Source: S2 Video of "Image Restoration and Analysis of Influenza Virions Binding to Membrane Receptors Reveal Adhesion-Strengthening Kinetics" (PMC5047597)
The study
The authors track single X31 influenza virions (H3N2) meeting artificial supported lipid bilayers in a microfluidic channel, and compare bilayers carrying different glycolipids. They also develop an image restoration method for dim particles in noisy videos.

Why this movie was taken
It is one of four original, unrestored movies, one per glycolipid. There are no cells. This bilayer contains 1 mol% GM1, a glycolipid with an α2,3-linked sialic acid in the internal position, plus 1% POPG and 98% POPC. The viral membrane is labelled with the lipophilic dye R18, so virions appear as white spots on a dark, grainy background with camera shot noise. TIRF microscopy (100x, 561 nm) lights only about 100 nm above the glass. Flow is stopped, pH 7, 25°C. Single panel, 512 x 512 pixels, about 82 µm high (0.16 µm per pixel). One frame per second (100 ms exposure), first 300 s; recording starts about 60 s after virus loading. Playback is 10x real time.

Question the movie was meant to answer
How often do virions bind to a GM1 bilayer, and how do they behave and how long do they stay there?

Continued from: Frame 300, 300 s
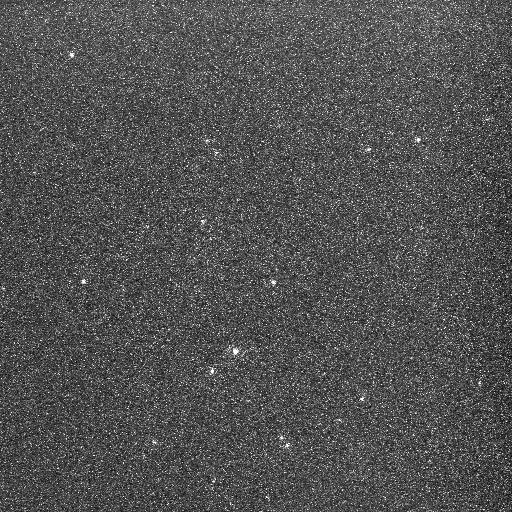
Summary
X31 virions reach the membrane by diffusion through still fluid. A compact, slow R18 spot means that something holds a virion there: a few weak HA–GM1 bonds, a non-specific attraction, or a defect in the bilayer. Several fixed virions are already present at 0 s. Others roam at roughly 0.1–0.4 µm²/s and pause for tens of seconds. A long-held virion in the lower centre lets go at 69 s, passes its neighbour and is caught again 5 µm away at 78 s. Attachment picks up around 95–120 s, and most later lasting arrivals stop where first seen. The left roamer slows and halts at about 163 s. The mid-field virion stops at 90 s, moves on, and from 122 s mostly hops between fixed spots. Arrest remains reversible: a dim virion leaves at about 183 s after 145 s, a bright one at 219–220 s after nearly two minutes, and another at 287 s after almost the whole recording. Distinct spots rise from about 8 per frame in the first 30 s to about 14–15 by 120–210 s and 17 in the last 30 s, so growth slows but does not stop. No fusion is seen.

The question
The movie answers this partly. Lasting binding is rare: about 15 distinct virions on roughly 6,700 µm² halfway through, with over 60 bright one-frame visits during the recording. Behaviour is clear: fleeting visits, slow roaming and arrest, with switching between the last two. Stays range from one frame to the full 300 s, since at least three sites are occupied throughout. Bright fixed virions lose only about 0–13% of their R18 signal over minutes, so most abrupt losses are detachments, not bleaching. The companion movies supply the missing comparison. By the same count, asialo-GM1, which has no sialic acid, holds about 4–7 virions per frame, while GM3 rises from about 40 to nearly 120 and GD1a is more crowded still. GM1 is thus only two to three times above the background surface and far below the other gangliosides. Those are also α2,3-linked, so the linkage is not what makes GM1 poor. With one movie per lipid, the small excess over asialo-GM1 is not proof of GM1-specific binding.

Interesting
1. Roaming does not need sialic acid. On asialo-GM1 a few virions also wander for many seconds, at 0.4–0.5 µm²/s, and others stay fixed for all 300 s. HA–GM1 bonds are therefore only one possible cause of roaming here. Test with HA-blocking Fab, free receptor analogue, or glycolipid-free POPC.

2. The mid-field virion uses two spots 0.8 µm apart, each twice: one at 122–133 s and again from about 151 to 247 s, the other at 134–147 s and again from 248 s, each time to within 0.1 µm. Its holds are therefore fixed in the surface: defects, exposed glass or immobile receptor patches. High confidence in the revisits, moderate in the cause. Test by labelling the bilayer at the same place and measuring lipid mobility by FRAP.

3. Several arrested virions lie in a rough row at lower centre. It bends by up to 1.5 µm over about 19 µm, and one member arrived by roaming, so a linear defect is possible but chance is as good an explanation. Low confidence. Test by asking whether later virions reuse these sites.

